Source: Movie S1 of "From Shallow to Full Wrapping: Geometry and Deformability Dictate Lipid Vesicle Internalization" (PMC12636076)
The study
The authors use giant unilamellar vesicles (GUVs), cell-free lipid membrane sacs made by droplet transfer, as a simplified model of how membranes handle soft cargo. They combine confocal microscopy with simulations to ask how vesicle size, deformability and adhesion affect the way a small and a large vesicle interact.

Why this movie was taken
It introduces the experimental system. GUVs of varying sizes are suspended in a solution containing polyacrylamide (0.25 wt %), a polymer that does not adsorb to the membrane and causes depletion-driven attraction between vesicles. The image is greyscale confocal fluorescence of the membranes; overlapping membranes appear brighter. Two panels, left and right, each show one small and one large vesicle, with parts of other vesicles at the edges. The identity of the bright spots is not stated. Each panel has its own clock, from 0.0 s to 19.8 s. Scale bar 10 µm.

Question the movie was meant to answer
How do the position, contact and shape of the two vesicles in each pair change over time, if at all, when this polymer is present?

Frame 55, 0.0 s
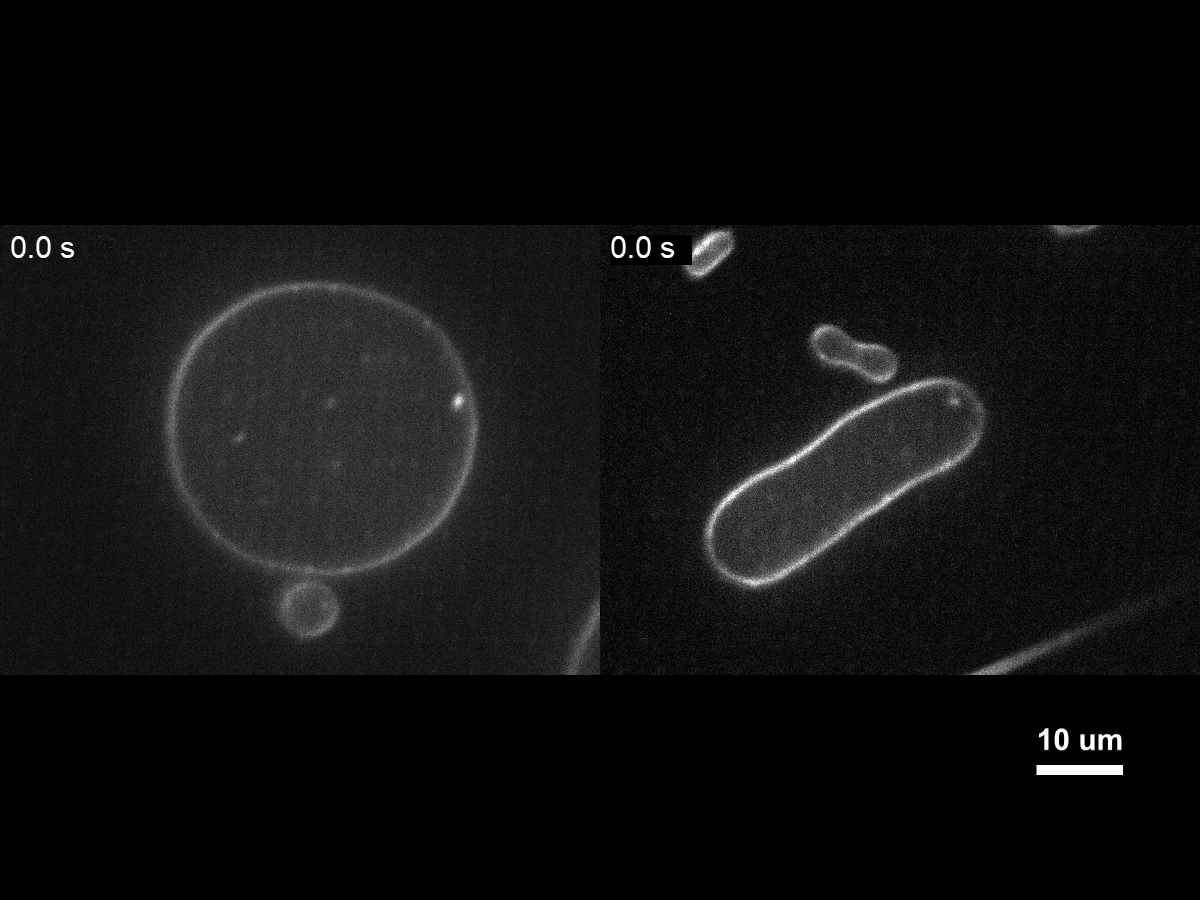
These are cell-free lipid sacs with no cytoskeleton or motor proteins, so any movement or shape change must come from passive physics. Each GUV is a fluid bilayer that bends easily but resists stretching. Its area is nearly fixed and its volume is held by osmotic balance, so the ratio of the two sets how far it can deform. Polyacrylamide coils cannot fit between two close membranes, and the resulting osmotic imbalance pushes the vesicles together. Depletion acts only over about the polymer's size, which should be well below a micrometre. The experiment asks whether this weak attraction can pay the bending cost of spreading contact or wrapping, as in the uptake of soft cargo.

In the left pair, both vesicles are nearly round in section, roughly 35 and 7 µm across, so they probably have little spare area. Two separate membranes can be made out between them, about 1.5 µm apart, so they are close but not in contact in this plane. In the right pair, both vesicles are deflated: the large one is elongated with a shallow waist, and the small one is a dumbbell about 11 µm long. A dark gap of about 1 µm separates them here. Both gaps are probably beyond depletion range, although either pair could touch above or below the plane. Neither small vesicle is visibly wrapped.

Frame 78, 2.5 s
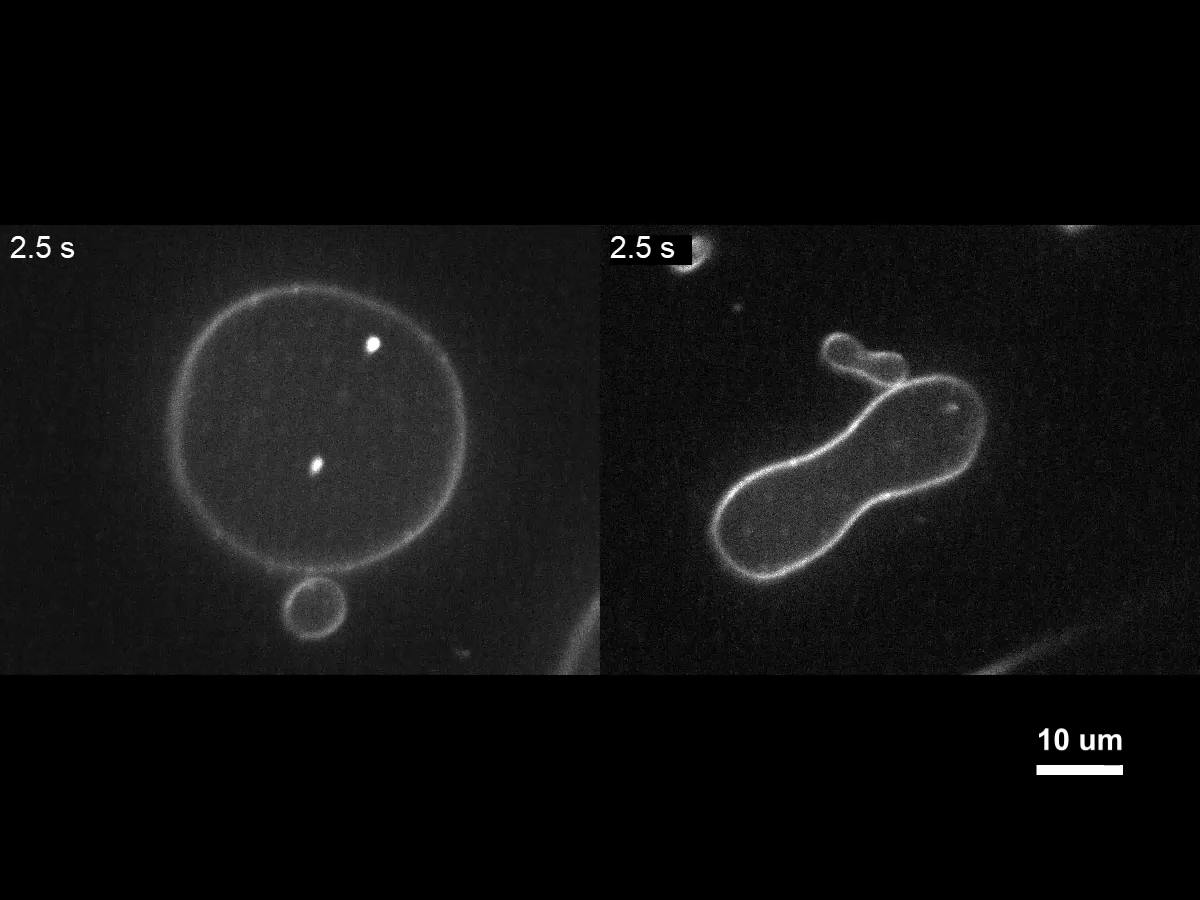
The deflated right-hand pair has come into contact. By about 1.4 s the near lobe of the small dumbbell meets the large vesicle's shoulder, beside its waist, and by 2.5 s the lobe tapers onto it over a short stretch with no resolvable gap. Brownian motion probably closed the original gap, since depletion is too short-ranged to pull across it; once the membranes are within polymer range, depletion could hold them together. Whether it does depends on the contact persisting.

The large vesicle's waist also narrows, from roughly 10 to 8 µm. Because both sides pinch inward, this looks like a soft bending mode of a deflated membrane, thermally excited, rather than wrapping; tilt or drift through the focal plane could contribute.

The left pair is still apart in this plane. The small vesicle blurs around 0.8 s as it drifts out of focus, then returns closer, and the spacing between the two membranes falls to about 1 µm by 2 s and stays there. Its large partner undulates gently, so it has somewhat more slack than I suggested earlier. Bright particles shift rapidly within its outline, probably by diffusion in its lumen.

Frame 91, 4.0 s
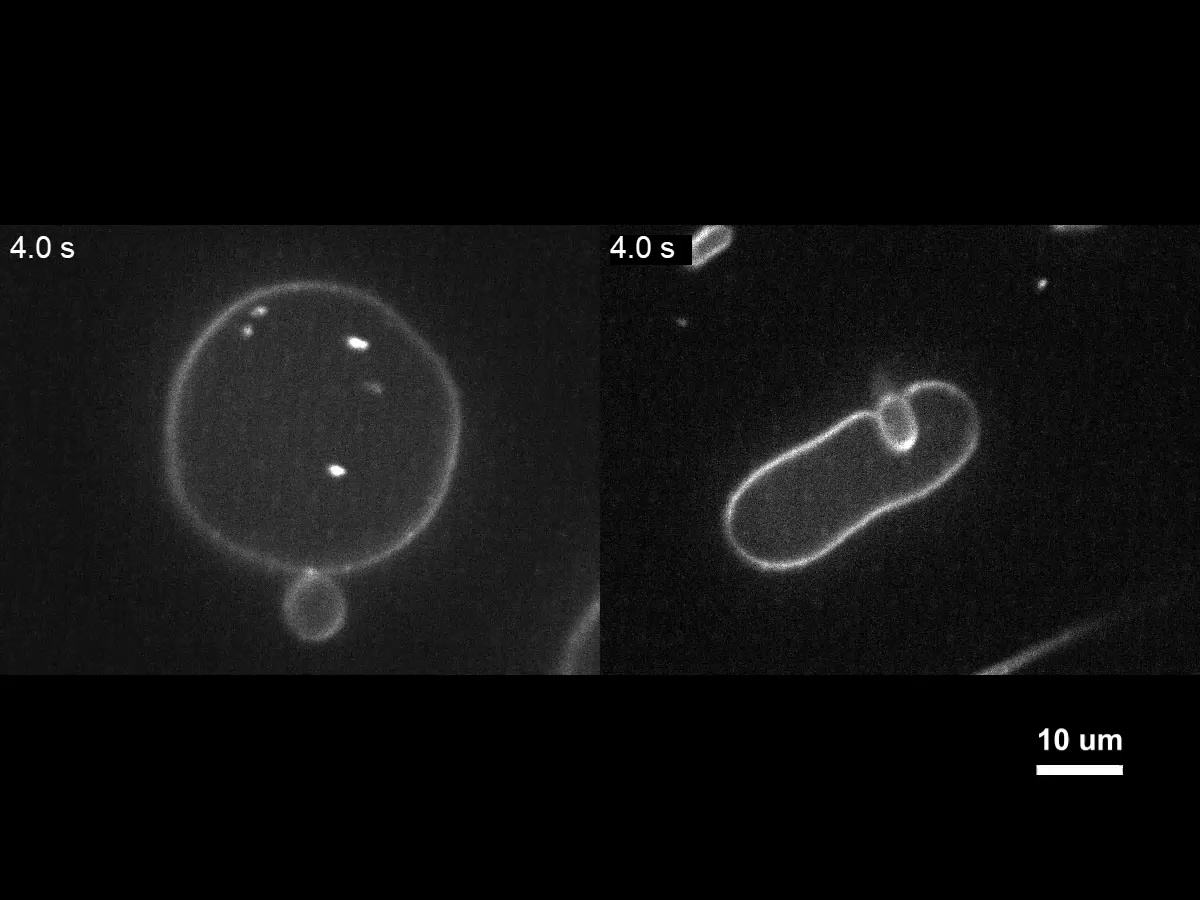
The contact on the right has persisted and grown into wrapping, so adhesion, presumably depletion, is now outweighing the bending cost of a deflated membrane. By 3.0 s the large vesicle dents under the near lobe of the small one and their shared boundary brightens, as expected for two apposed bilayers. The dent becomes a cup by 3.3-3.5 s, and by 4.0 s most of the lobe sits in a deep inward pocket, lengthened along the entry direction. The lobe's outline persists, giving no sign of fusion.

The large vesicle's waist relaxes as the pocket deepens, probably because the pocket takes up spare area that the peanut shape had held. The dumbbell swings from lying obliquely to entering end-on, and its trailing lobe blurs and fades from 3.3 s, so it is probably also tilting out of the focal plane, and how much remains outside is uncertain.

On the left, the pair makes its first visible contact only at about 3.9 s, when the roughly 1 µm gap closes and the two membranes merge into one brighter spot. The small vesicle tapers to a point there, perhaps through local adhesion or a shape fluctuation that bridged the last distance. Nothing is wrapped yet.

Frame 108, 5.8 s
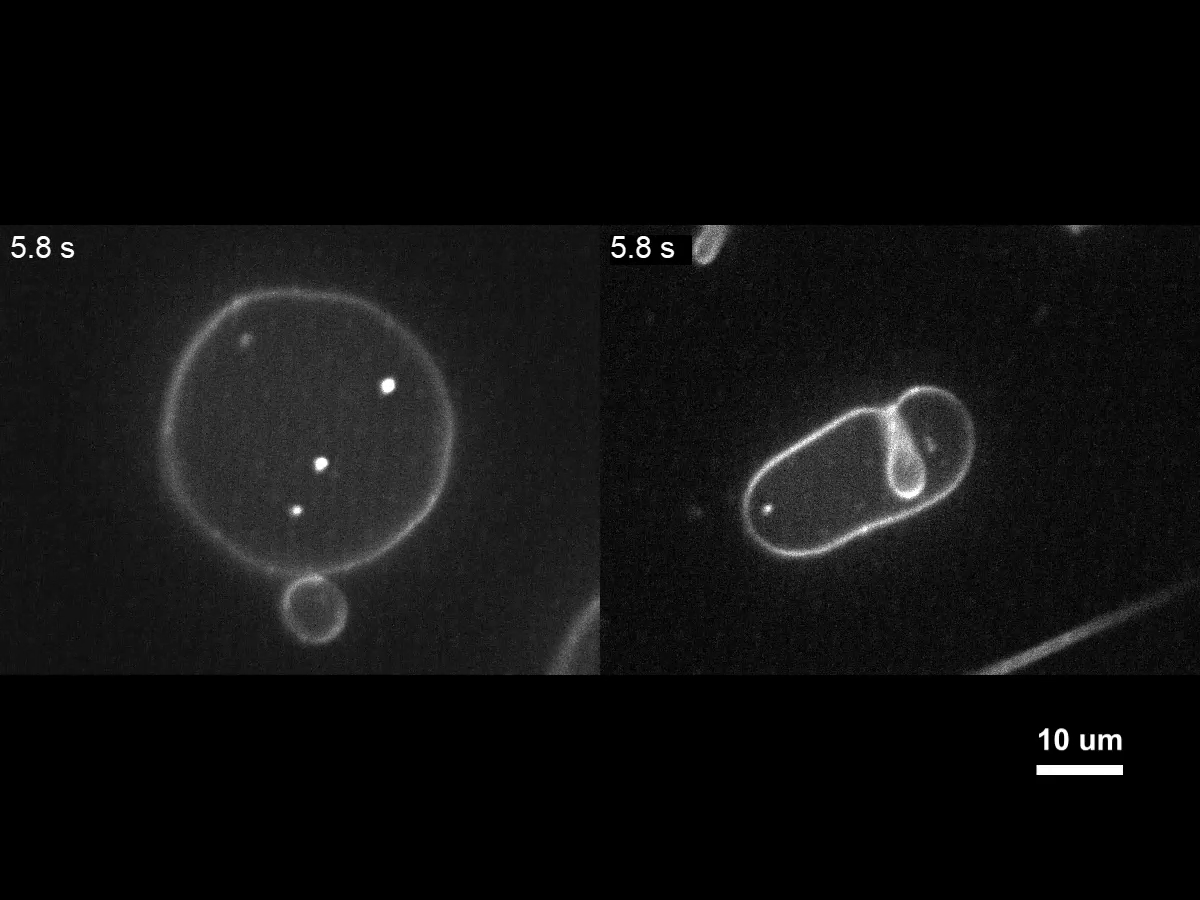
The deflated right-hand vesicle has now taken in nearly all of the small one, so the adhesion, presumably depletion, is still gaining contact area. The enclosed body lengthens from about 6 to 10 µm between 4.0 and 5.2 s, then stops deepening. That is close to the original dumbbell's length and nothing clearly protrudes, so the trailing lobe probably followed inside, easing my earlier doubt about how much remained out.

The cargo pays by deforming too: the dumbbell becomes a club, then by 5.8 s a teardrop tapering toward the mouth. The rim is probably drawing in to add contact, squeezing soft cargo into a tail. The pocket still reaches the outer membrane in this plane, so scission is not shown. The host shortens by roughly 3 µm and its remaining waist flattens, consistent with spare area feeding the pocket.

On the left, the small vesicle rounds up again while staying in contact, so its pointed tip was probably a fluctuation rather than spreading adhesion.

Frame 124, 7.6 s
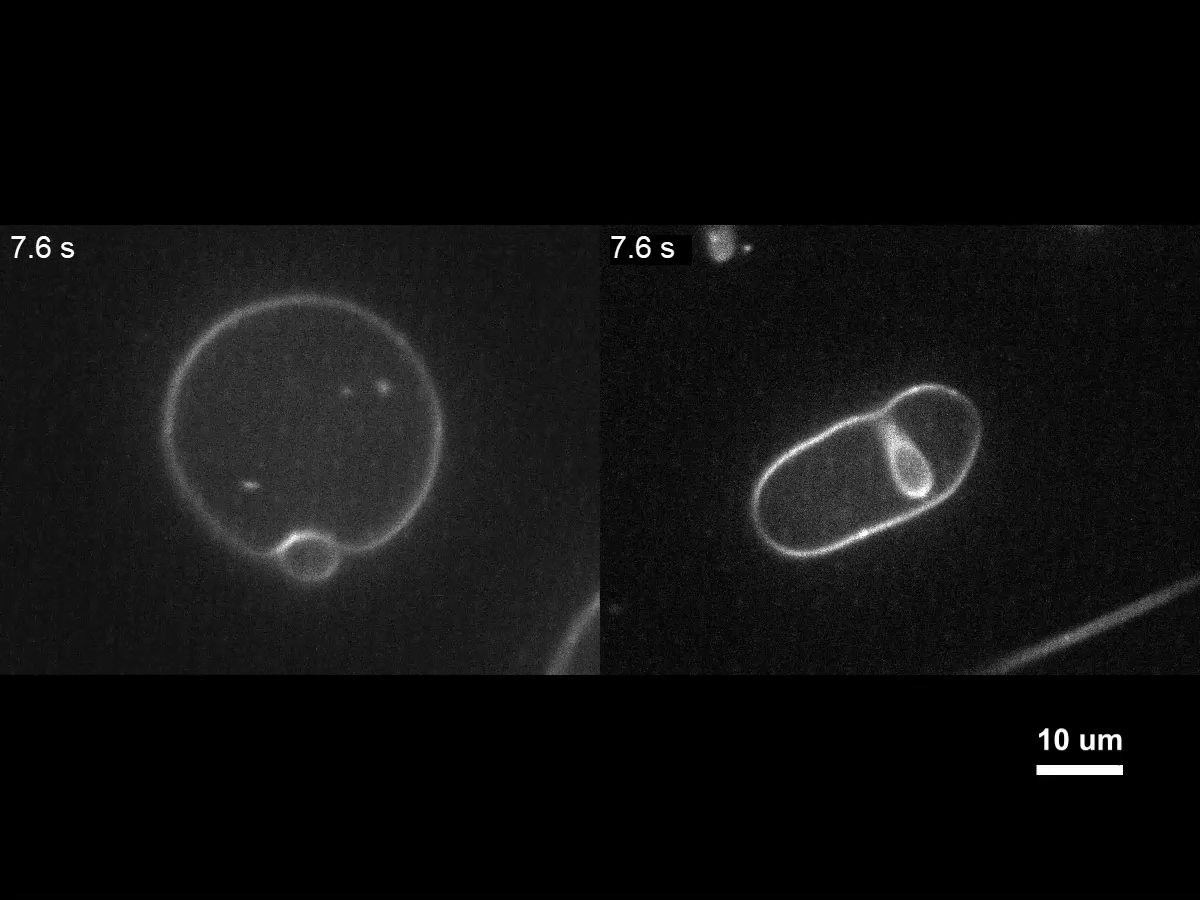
The left pair has now begun wrapping too, so adhesion, presumably depletion, is overcoming the bending cost here as well. The small vesicle starts to move inward and the contact widens from about 6.0 s, and by 7.6 s nearly half of its depth sits in a cup, with the brightest shared boundary on one side. Contact had first appeared about 2 s earlier. That delay is unexplained; a favourable fluctuation or drainage of trapped fluid may have been needed. The cup shows that this nearly round host has enough spare area to bend inward, and its outline is still gently undulating rather than taut.

The cargo flattens along its entry direction, to about 0.85 of its width, perhaps because a shallower cup bends the host less. Simulations of soft vesicles wrapped at a planar membrane also give flattened, oblate shapes up to about half wrapping (PMC9933614). Both outlines also become smaller in section, so a shift of the focal plane probably contributes to the apparent shrinkage. The right-hand cargo was instead drawn out.

On the right, the teardrop persists. Around 7.1-7.3 s the host outline runs smoothly across the mouth and the cargo's tail fades before reaching it; by 7.6 s tail and notch have returned. The neck probably tilted through the focal plane, since true scission should not reverse.

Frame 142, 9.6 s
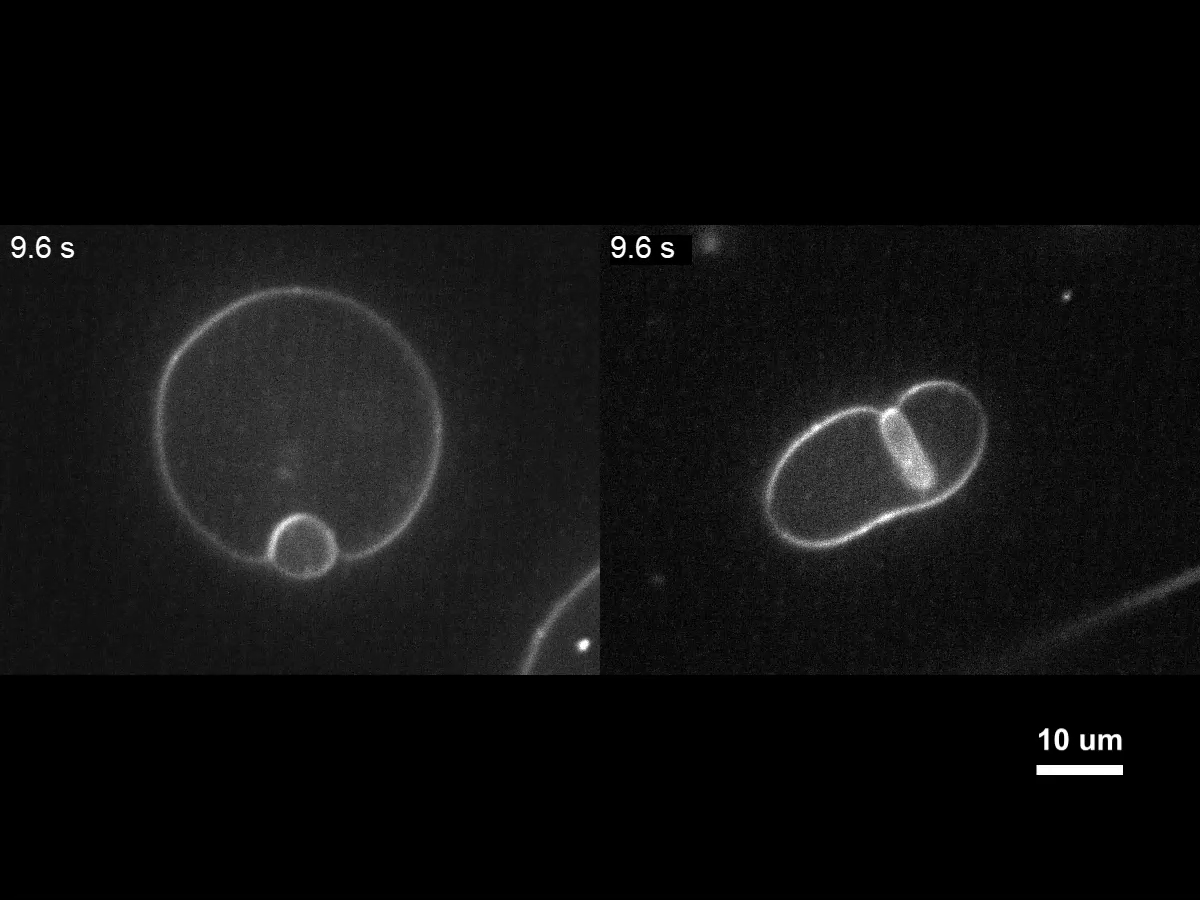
The left cargo sinks deeper, with adhesion (presumably depletion) still adding contact. About two thirds of its depth now lies inside the host, up from nearly half, and the enclosed arc is brighter than the exposed cap, as expected for two apposed bilayers. The cargo also rounds up, from about 6 to 7.5 µm along the entry direction. Flattening was therefore probably a passing feature of the shallow cup, since a deep pocket can fit a rounder cargo. The host's section, narrowest near 8.2 s, widens again while uptake continues, so its earlier narrowing came at least partly from the focal plane rather than from area lost to the cup. Its outline now becomes smoother, with departures from a circle falling by nearly half, which would fit spare area being drawn into the pocket.

On the right, uptake does not deepen, but the cargo changes shape. From 8.0 to 8.6 s its tail widens and its bulb narrows, leaving a blunt rod about 10 by 3 µm, probably as luminal fluid moves toward the mouth, though rotation could contribute. This weakens my idea that the rim was progressively squeezing the tail. The rod still reaches the outer membrane, so scission is not shown. The host's waist returns on both sides, so it still has slack, and bending of host and cargo is probably coupled.

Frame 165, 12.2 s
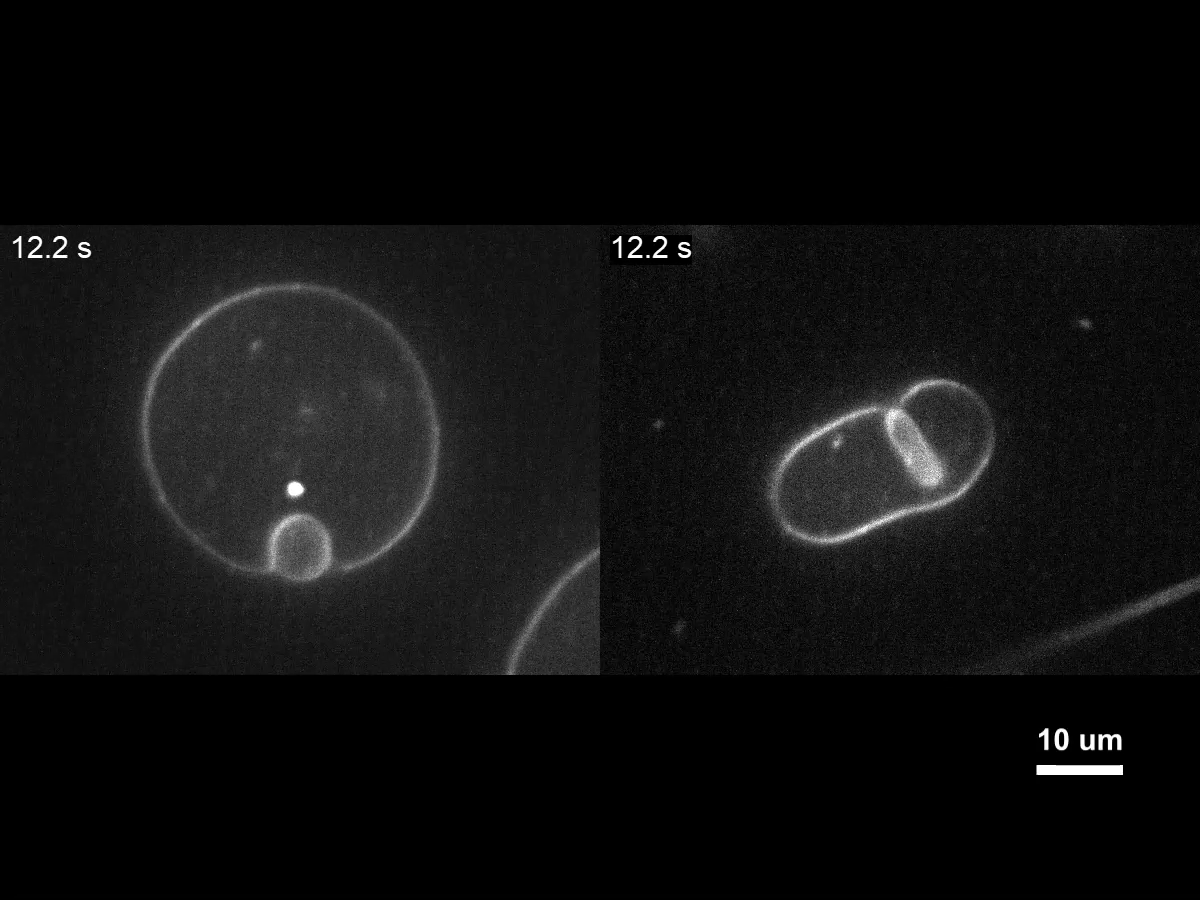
The left pair is still gaining adhesion area, though more slowly: roughly 80% of the small vesicle's depth now lies inside the host, up from about 70%. The host membrane meets the cargo nearer its outer pole, leaving a smaller exposed cap. The cargo also narrows from about 8 to 7 µm while lengthening slightly along the entry direction, so it is now a little taller than wide. A contracting rim probably squeezes it this way, although its hazier interior suggests the plane has moved off its equator, which could contribute.

The right pair appears to have reached a plateau. Its rod keeps nearly the same length and stays joined to the outer membrane at the notch, while the host retains its waist. Since slack remains, lack of host area is probably not the limit; little unwrapped cargo may be left, and pinching off would require membrane scission, which depletion does not directly provide.

Bright particles move through both hosts' outlines within fractions of a second, as expected for diffusion in a fluid lumen.

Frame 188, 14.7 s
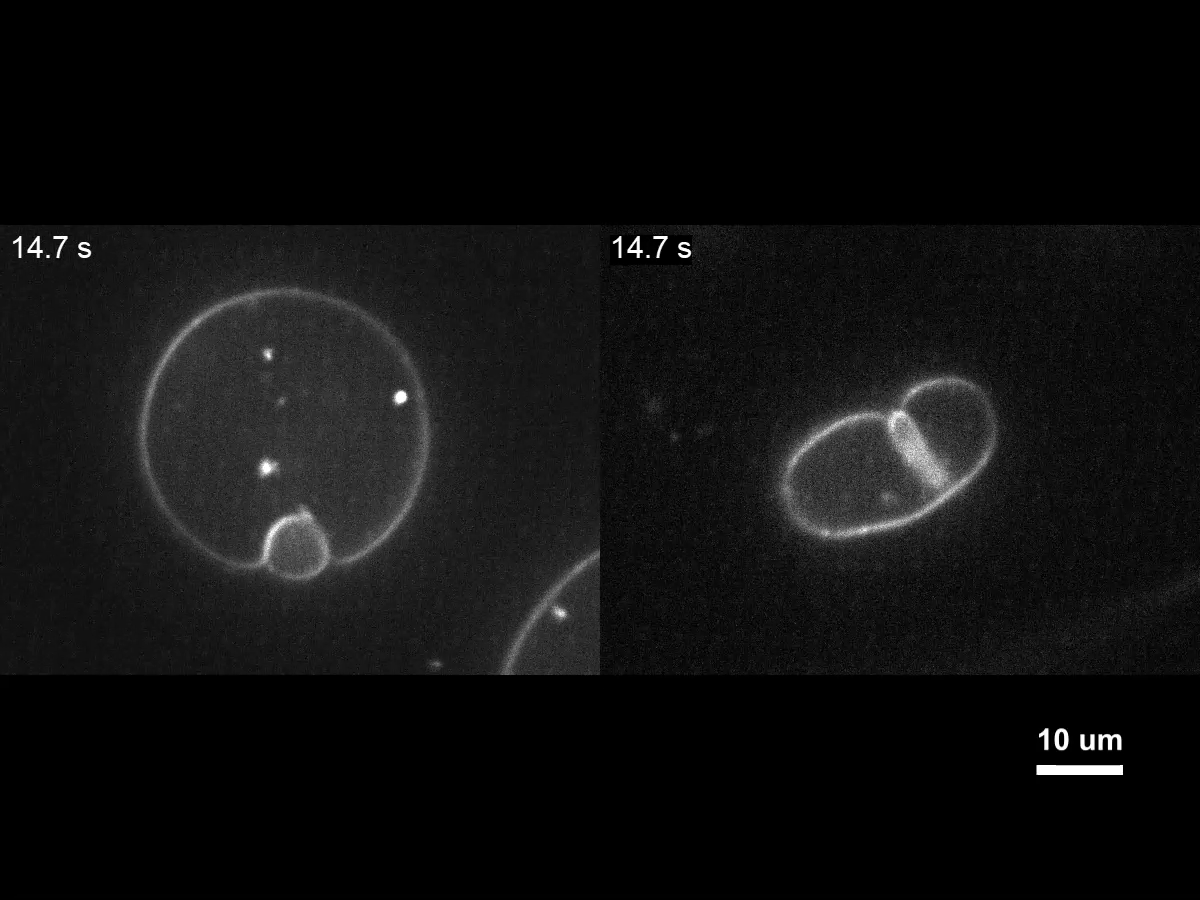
The left pair has probably reached its own plateau, with adhesion (presumably depletion) holding the cargo but no longer clearly gaining area. About three quarters of the small vesicle's depth lies inside the host, indistinguishable from the last estimate, and an exposed cap remains. The host outline undulates less than before uptake, so it may be running short of spare area, and rising tension could then oppose further wrapping. In other work, whether engulfment is partial or complete depends partly on the host vesicle's excess area (PMC11187966), and tension stabilises partly wrapped states in simulations (PMC9933614). Bending at the tightening mouth, where the host turns inward on both sides, could also contribute. The cargo becomes rounder again, about 7.4 µm each way, without the mouth opening, which weakens my suggestion that a contracting rim was squeezing it.

On the right, the notch flattens from about 12.9 to 13.8 s. The cargo's end becomes a rounded cap with a thin gap beneath the host outline, then the notch deepens and the two meet again by 14.3 s. As at 7.1-7.3 s, this reversal suggests that the neck left and re-entered the focal plane, not that it broke. The host's opposite flank loses its inward curve from about 13.5 s and bulges slightly, and the rod's deep end comes to overlap it, perhaps partly through rotation. Because that gap lies in the lumen, external polymer should not make the two surfaces adhere. Neither pair shows scission.

